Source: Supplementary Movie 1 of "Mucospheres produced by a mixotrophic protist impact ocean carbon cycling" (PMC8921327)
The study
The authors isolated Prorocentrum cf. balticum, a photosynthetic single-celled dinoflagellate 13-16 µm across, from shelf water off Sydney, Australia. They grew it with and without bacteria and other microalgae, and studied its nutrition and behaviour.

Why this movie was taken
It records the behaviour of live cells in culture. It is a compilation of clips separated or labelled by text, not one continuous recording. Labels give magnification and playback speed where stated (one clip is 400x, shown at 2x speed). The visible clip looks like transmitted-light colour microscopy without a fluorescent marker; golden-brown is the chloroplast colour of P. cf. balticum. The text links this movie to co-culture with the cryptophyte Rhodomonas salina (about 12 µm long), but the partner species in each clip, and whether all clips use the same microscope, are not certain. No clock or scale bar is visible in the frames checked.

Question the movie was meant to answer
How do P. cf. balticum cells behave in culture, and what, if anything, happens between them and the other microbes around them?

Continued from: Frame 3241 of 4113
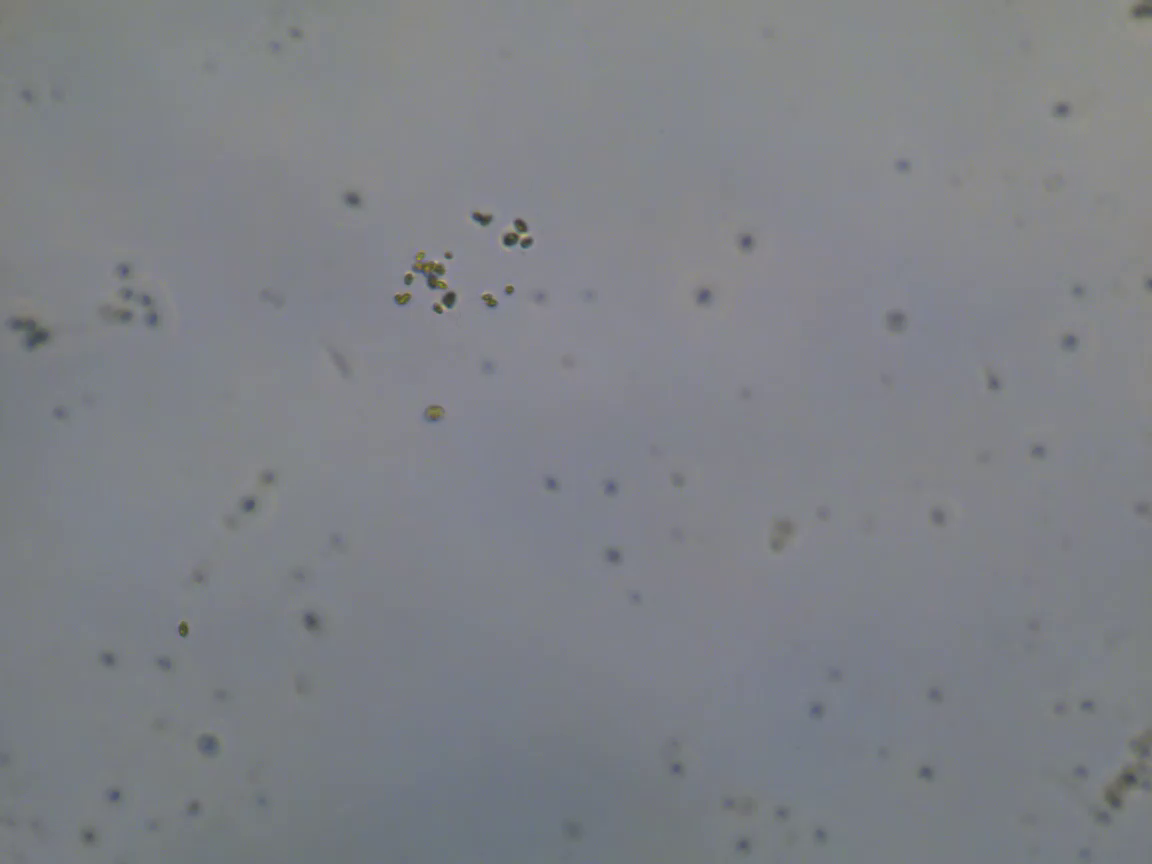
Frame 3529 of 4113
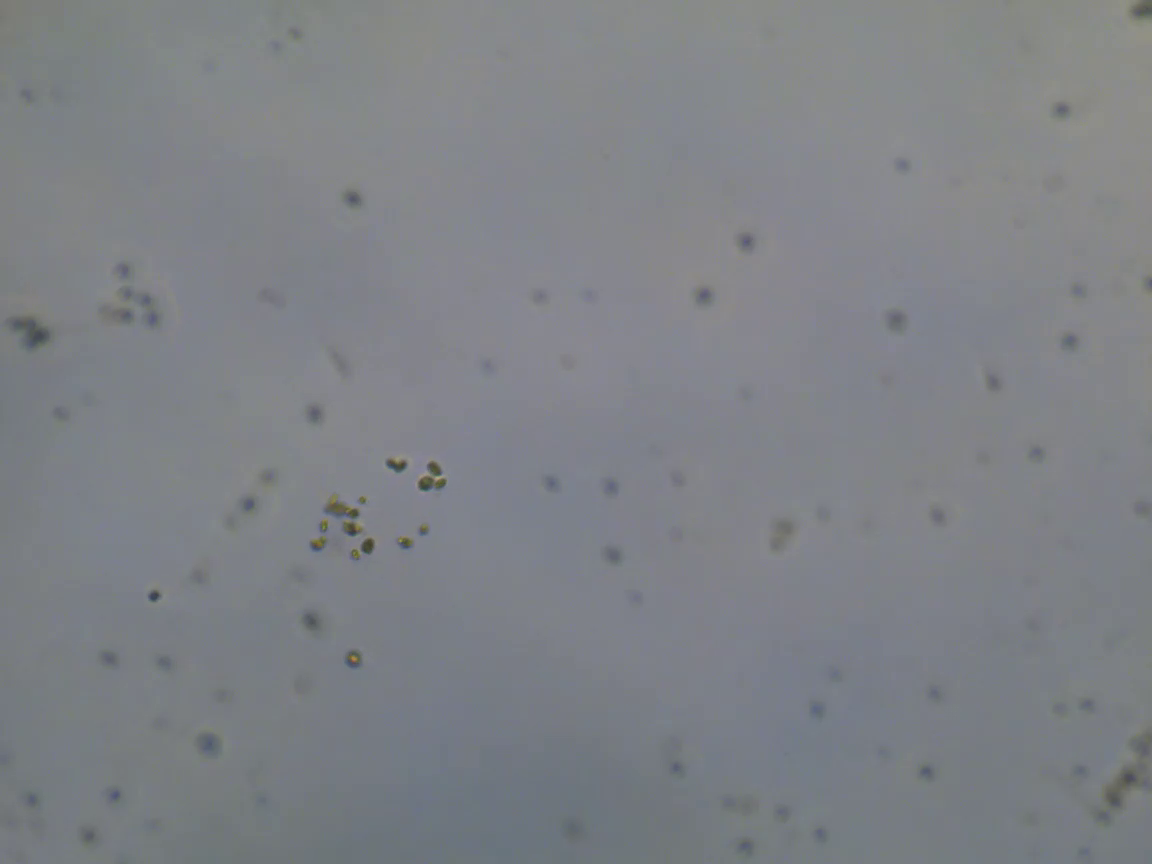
*P. cf. balticum* now tows a mucosphere full of prey, which strengthens my tentative identification of the lone cell. Taking it as about 15 µm, cell and cluster each travel roughly 175 µm in the same direction, the cell leading by about 70-80 µm. It swings sideways by some 45 µm and returns, and the cluster bends its path the same way slightly later. Through all of this the distance from cell to cluster centre stays constant to within about 3%, as on a taut line that hardly stretches. Two bodies merely drifting in the same flow would not keep so fixed a length while one of them swings; an invisible gel sphere or mucus thread joining them would.

During the swing a free alga swims straight up to the leader, overlaps it, passes on between leader and cluster and drops out of focus. The cluster moves on past it and leaves it behind, so this encounter does not end in visible capture.

The algal packets keep their spacing, so gel links them too. Surrounding specks stay still, arguing against broad flow. The caption says "hauling", but no thread is visible. Towing might move the trap into fresh water or precede its release; neither release nor feeding is seen.

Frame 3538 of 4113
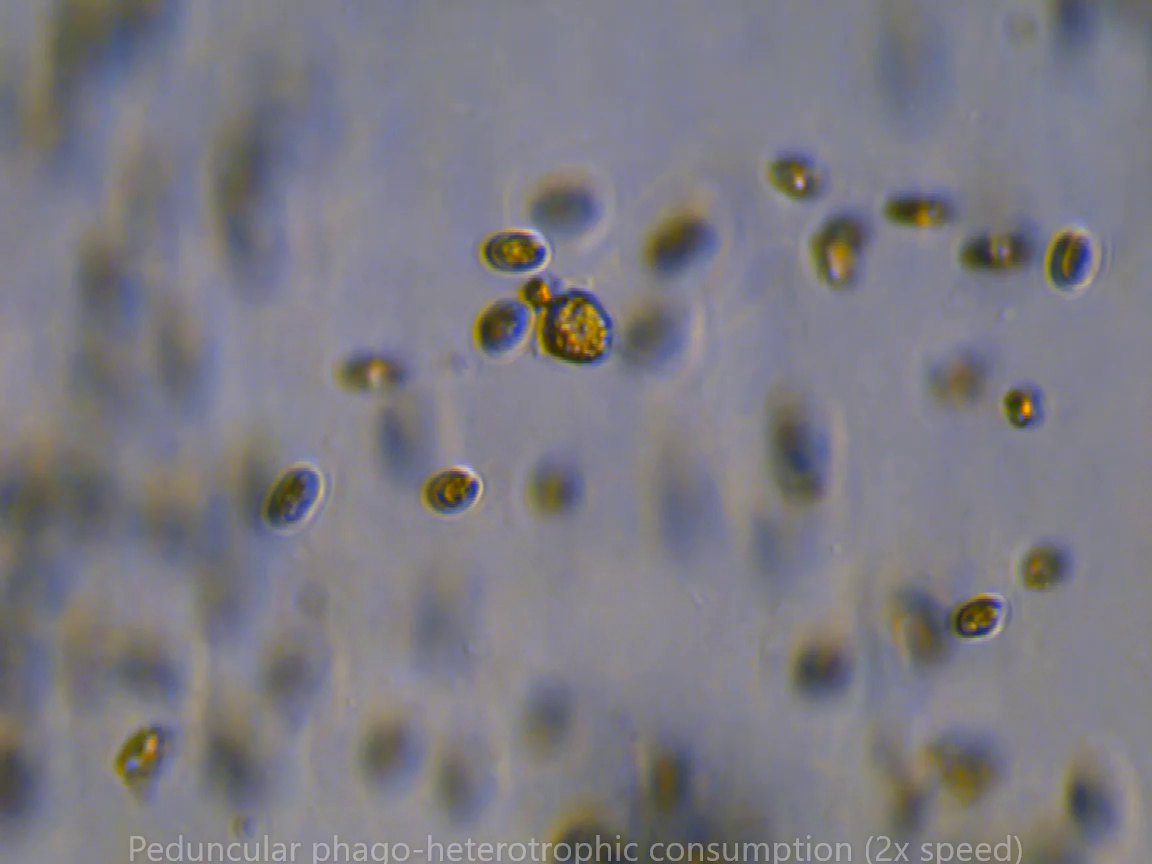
*P. cf. balticum* may now be feeding. One larger, rounded, granular cell touches a small pigmented body lodged between it and two oval algae. If the large cell is about 15 µm across, the ovals are roughly 12-14 µm long, fitting *Rhodomonas*, while the body is only about 7 µm. It could be a partly emptied prey cell, but also a smaller alga or a *Rhodomonas* seen end-on.

The caption fading in names a peduncle, a feeding tube that other dinoflagellates extend to draw out or take in prey contents. For a cell enclosed in rigid plates, a tube through the flagellar pore area would avoid having to open wide. No tube is visible here, and the golden granules could be chloroplasts or reserves as easily as food.

The cells that can be followed hold still over these few frames. Steady shrinkage of the touching body, or its movement into the larger cell, would be real evidence of ingestion. The hauling clip ended without showing release.

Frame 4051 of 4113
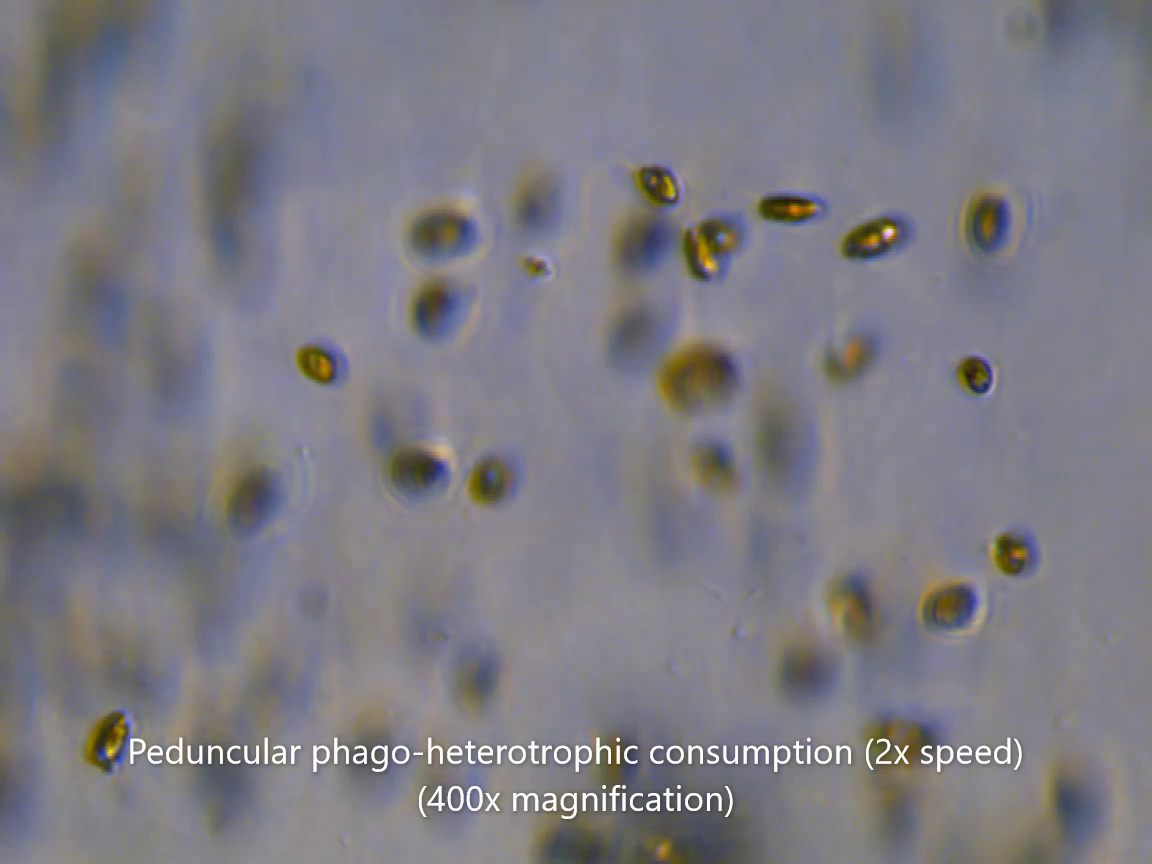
*P. cf. balticum* consumes the contents of the small pigmented body here, the best evidence of feeding so far. The body stays pressed to the cell as both turn, and its golden area falls by roughly four-fifths: it shrinks in steps at first, then collapses from a rounded body to a flat scrap about when the predator jerks sharply. When the predator leaves, travelling about 30 µm and out of focus, only a scrap with a small brownish granule remains near the feeding site, so the body was not merely hidden behind the cell.

Emptying during contact fits suction through a peduncle better than swallowing whole. In related species, peduncle feeding likewise shrinks the prey gradually, involves short jerks, and ends with one or two granules, presumably starch, being shed (PMC10384473). No tube is visible here, however, and a small granule near the prey early on could be leaked material or debris. The predator's rounder outline may reflect turning rather than filling.

The two neighbouring oval algae remain uneaten, so it handled one prey item at a time. Many suspended algae drift the same way by unequal amounts, as a deforming gel or local flow could cause.

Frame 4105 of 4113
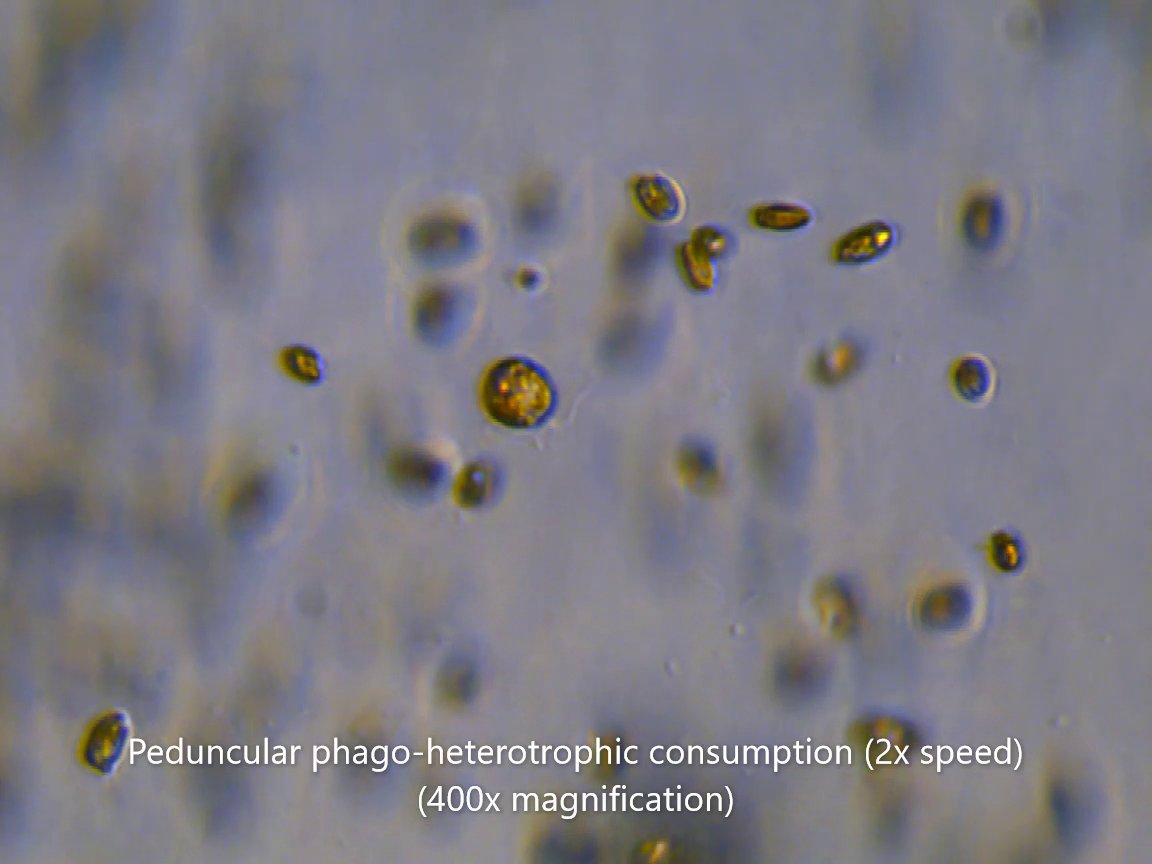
*P. cf. balticum* swims vigorously again after its meal, but keeps to the same neighbourhood. It darts about 20-25 µm toward the feeding site and then away, makes several reversals of roughly 40 µm each, returns past the prey remnant, and settles sharply focused about 23 µm from it. The smeared outline during the darts fits flagellar bursts. In related species such jumping inside the trap typically precedes the next feeding event, as if scanning for held prey (PMC10384473). Here the looping could be that, or confinement by the gel; no wall shows to decide between them.

The surrounding algae, some probably *Rhodomonas*, keep their spacing as it passes, as held prey should. None is taken, and the remnant, still carrying a pigmented granule, is left behind. That granule could be an indigestible residue such as starch or a sign of incomplete emptying.

A faint curved line beside the resting cell might be a flagellum or mucus strand, but does not show a peduncle. Across the clips, capture on contact, retention, towing and one probable meal are well supported; secretion, active attraction, abandonment and carbon export remain unseen.

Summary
*P. cf. balticum* lives inside a mucosphere, a nearly invisible gel revealed by attached particles. In separate clips, the swimmer alternates between turning at one fixed spot and darting through the interior, inside a stationary, particle-lined boundary (frames 109-892), and focusing reveals bacteria-sized particles held in a three-dimensional shell (901-1414). Algae, probably *Rhodomonas*, are held in a dense cluster. One free alga swims about 300 µm into its edge, struggles and becomes immobile, while others pass or turn away (1423-2152). A second alga reaches another cluster, a dome probably resting on the chamber floor, tumbles along it and comes to rest (2152-2665). A larger dark cell then behaves as if tethered to a paler one (2791-3232), and a probable *P. cf. balticum* leads an algal cluster about 175 µm at a nearly fixed distance, as if towing it (3241-3529). Finally, a cell pressed against a small pigmented body empties most of it, leaves a remnant and swims on (3538-4105). The gel lets a small photosynthetic swimmer concentrate and immobilise prey, then consume them one at a time, probably adding nutrients to what photosynthesis supplies. The clips cannot be joined into one individual's timeline.

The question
The movie answers much of it. It shows that *P. cf. balticum* moves within a structure that holds bacteria-sized particles and algae at several depths (892, 1414, 2143, 2665), and that swimming algae are arrested on reaching it (1936, 2665). Feeding is well supported: the prey's pigmented area falls by about four-fifths during contact (3538-4051), though no peduncle is visible. Towing is strongly supported (3241-3529); large-prey capture is only suggested (3232). Secretion, growth of the sphere, abandonment and sinking are never seen. Attraction is undecided: one swimmer heads straight in, but others leave, turn back or pass (1423-2152). Culture experiments reported elsewhere found chemical attraction, and abandoned, sinking spheres (PMC8921202). Species identities are inferred from size and shape.

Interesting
First, the cell keeps returning to the same parking spot after bouts of darting (109-892), and in the prey-laden cluster the suspended algae shift up to 6 µm inward when darting starts and recover when it ends (1814-2143). Related species rotate at fixed places and draw water through the trap (PMC10384473), so the owner's turning may help to hold or ventilate the gel. I am fairly sure of the timing in one clip, less sure of the cause. Tracer beads and high-speed imaging could map flow and gel stiffness.

Second, the probable owner keeps within about 3% of one distance from its loaded cluster while swinging sideways, and the cluster follows slightly later (3241-3529). That suggests a taut, hardly extensible link. Towing could refresh the water around the trap or precede release. I am fairly sure of the link; stained mucus, flow tracers and cutting the thread would test it.

Third, the predator leaves a small pigmented remnant and neighbouring algae uneaten (4051-4105). Related species shed similar granules after peduncle feeding (PMC10384473), so the remnant may be normal residue. Uneaten, immobilised prey would leave organic carbon in the trap for bacteria or sinking. Labelled prey and nutrient manipulation could measure how much is consumed, leaked and left behind.

